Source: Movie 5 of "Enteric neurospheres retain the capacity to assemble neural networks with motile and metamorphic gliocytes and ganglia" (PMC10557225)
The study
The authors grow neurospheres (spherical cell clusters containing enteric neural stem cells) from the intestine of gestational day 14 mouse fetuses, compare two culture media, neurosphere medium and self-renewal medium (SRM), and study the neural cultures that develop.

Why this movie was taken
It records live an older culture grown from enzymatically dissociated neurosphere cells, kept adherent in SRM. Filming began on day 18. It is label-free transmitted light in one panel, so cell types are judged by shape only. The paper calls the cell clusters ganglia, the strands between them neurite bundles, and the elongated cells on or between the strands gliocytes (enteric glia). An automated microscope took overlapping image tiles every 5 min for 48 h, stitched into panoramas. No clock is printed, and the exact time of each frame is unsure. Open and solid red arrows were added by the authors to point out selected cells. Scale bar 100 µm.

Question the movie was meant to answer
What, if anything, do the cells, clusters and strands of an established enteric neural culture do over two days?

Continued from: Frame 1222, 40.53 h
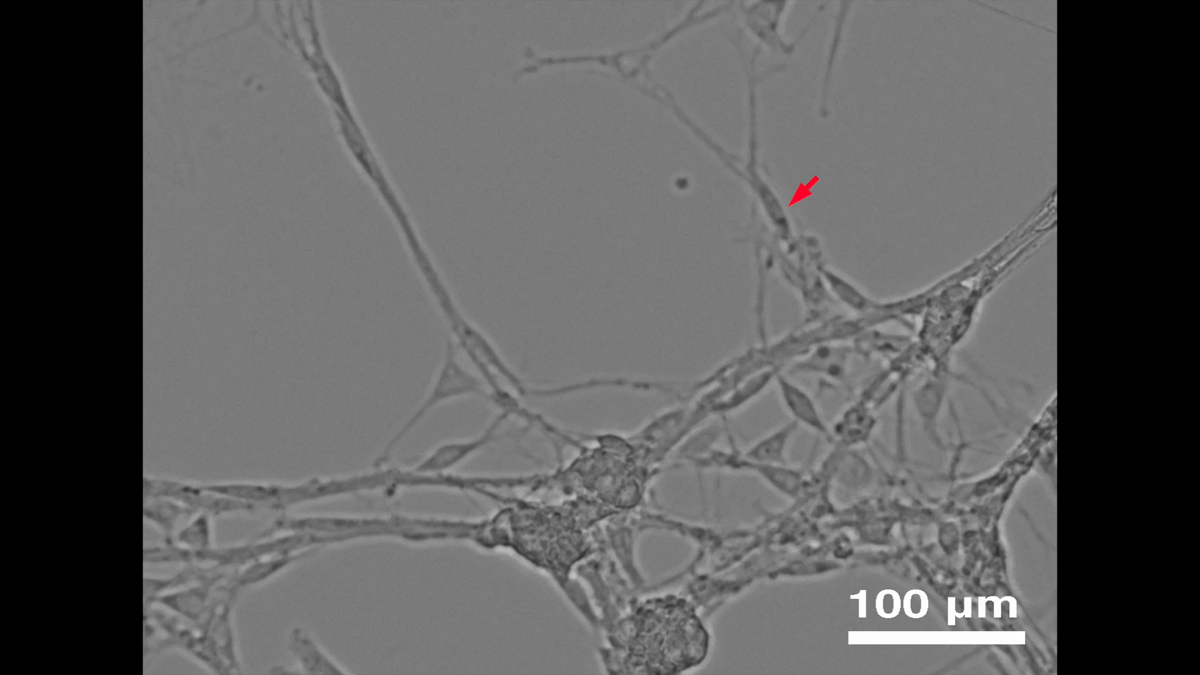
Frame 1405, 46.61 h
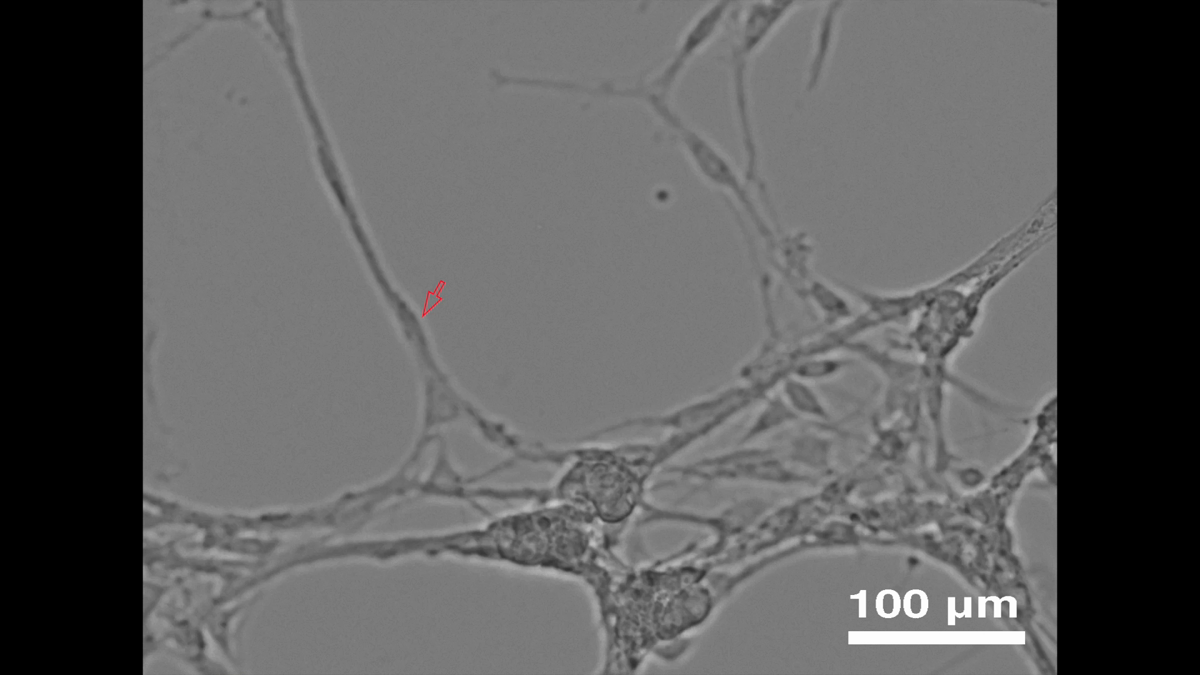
The tall strand now splits its load between the central ganglion and the upper left bundle. The triangular gliocyte hanging from its foot is drawn in, mostly between 44.6 and 45.6 h, and its arm becomes a stout branch that bends the strand and curves smoothly into the bundle. Tension and zippering along the cell's tether probably did this. The open-arrowed cell climbs roughly 30 µm up the strand, away from this junction.

The solid-arrow gliocyte climbs roughly 40 µm past the fork onto one of its two processes, broadening briefly before becoming a spindle again. Below the thick-bundle ganglion, the knotted strand slackens and frays after 42.6 h, while a separate cord forms beside it. The spindle braced against the knot loses that grip and shortens toward the thick bundle.

The body with two dark spots becomes a spindle along this bundle, so it was probably neither dying nor dividing. The lowest ganglion loses its round outline and draws about 20 µm closer to the central one. No division is visible.

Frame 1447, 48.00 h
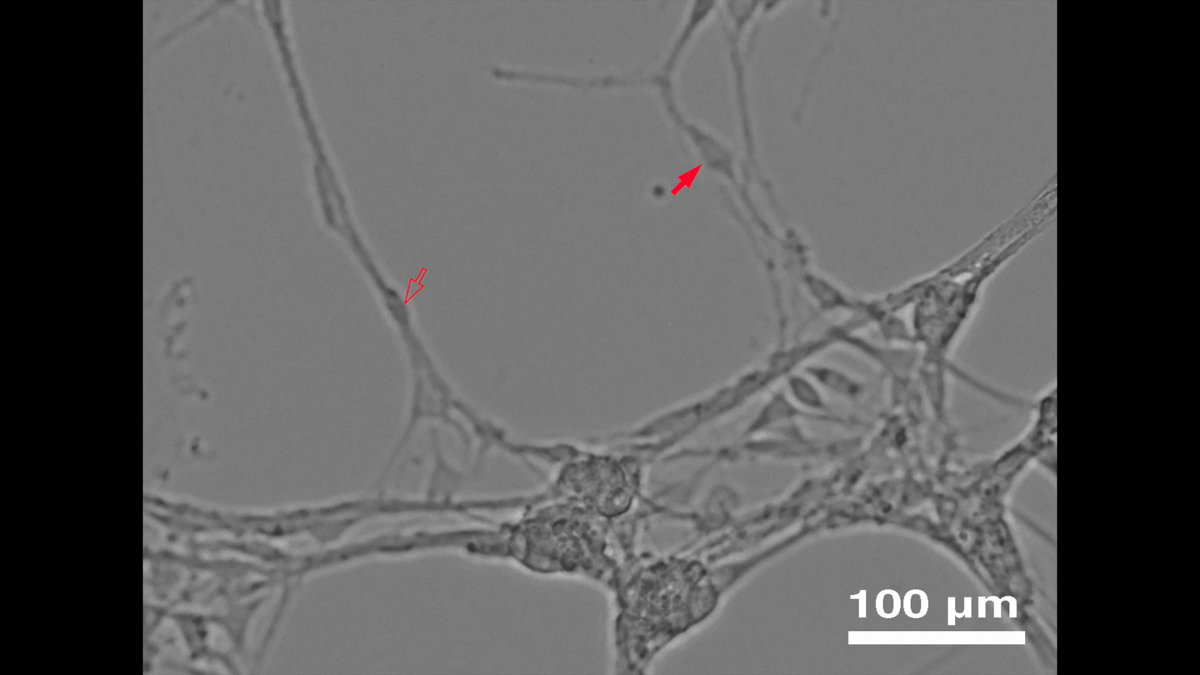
The tall strand sheds its side anchor and pulls mainly on the central ganglion again, so the split load at 46.61 h was temporary. Its stout branch to the upper left bundle thins from about 47.3 h, leaving a triangular web with faint threads, while that bundle straightens toward the ganglia. Adhesion at the side contact probably yielded to tension. The ganglion beside the central one loses its drawn-out flank and rounds up against it, suggesting local compaction.

Gliocytes still move within this framework. One bulges from the upper tall strand; the open-arrowed cell shifts only slightly upward, and the solid-arrowed one broadens without clear travel. In the lower loop, an oval cell swings obliquely and moves roughly 10 µm from the thick bundle. Near the right-hand knot, a rounded cell joins the lower network by 47.07 h. No division is visible.

Across two days, the ganglia stay linked while cells and connections keep changing, so this established culture remains a living, reversible network.

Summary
By day 18, enteric neural stem cell progeny, probably mainly neurons and glia, form a plexus-like network of ganglia joined by neurite bundles. Adhesion and actomyosin traction probably hold it together. In the first 3.5 h, gliocytes reshaped, regripped and crept to strands while the layout held. By 9.56 h side processes had merged into the tall strand. Cell bodies clumped along the thick bundle by 15.63 h, loosened by 21.71 h and tightened again into a small rounded ganglion by about 38 h. Flat, probably fibroblast- or smooth-muscle-like cells moved independently: one crossed the tall strand at 7.5-9.3 h without bending it, and a binucleate one crossed it and passed the thick bundle (16.4-24.5 h). On Day 2 a gliocyte braced by three arms lost and regained an anchor, then merged with the tall strand by about 39 h. That strand's foot splayed by 34.46 h, closed by 40.53 h, and gained and shed a side branch by 48 h. The central ganglion and its neighbour, about 105 µm apart centre to centre at first, were about 50 µm apart at 24.5 h and ended pressed together, about 35 µm apart, with a third ganglion drawn about 30 µm closer.

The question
The movie answers partly, and clearly for movement. Cells keep moving: gliocytes leave, ride and rejoin strands (0.50, 3.49, 15.63, 28.38, 46.61 h). Strands merge, splay, bend and lose contacts, often reversibly (9.56, 21.71, 34.46, 40.53, 48.00 h). Ganglia shift, compact and draw together, as 0.00, 24.50 and 48.00 h show, while the main links persist. So the culture remains dynamic, but with a durable framework. No completed division was resolved: flat cells rounded up near 9.2, 16.4 and 29.2 h, and one briefly became two touching bodies, but no daughter pair lasted. Brief mitoses, or divisions inside dense ganglia, could still be missed. Cell identity, forces and neuronal activity are not shown. Exact speeds are uncertain, and the dissolve between the Day 1 and Day 2 clips (about 24.4-25.3 h) makes doubled strands and sudden cells there meaningless.

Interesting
1. Ganglia converge as bundles smooth and gaps empty. Tension along neurites or glia may pull whole ganglia together, rather than cells migrating singly. The convergence is fairly certain (0.00, 24.50, 48.00 h), its cause is not; growing adhesion, as avian enteric neural cells show with age (PMC4448751), could add to it. Laser-cutting one bundle, or inhibiting myosin II with blebbistatin, should show recoil or stop the approach.

2. Gliocytes hang from several tethers and relocate when one yields (25.10-26.89, 34.46-40.53 h). They could act as mobile braces that sense or adjust tension. In cultured axons, tension peels bundles apart while adhesion zips them (PMC5478281), so such a brace could tip a strand either way. The behaviour is clear; a role is a guess. A Sox10 or Plp1 glial reporter would confirm identity, and ablating single tethered cells would test whether strands then shift.

3. A flat cell passes a strand that later bows toward it, then relaxes partly after it leaves (16.4-24.5 h). Mesenchymal cells may thus shape the plexus. Confidence is low to moderate, because a gliocyte tethered between them could also pull, and an earlier flat cell crossed the same strand without bending it (7.5-9.3 h). αSMA or PDGFRα staining, traction-force microscopy and cultures depleted of these cells would test it.

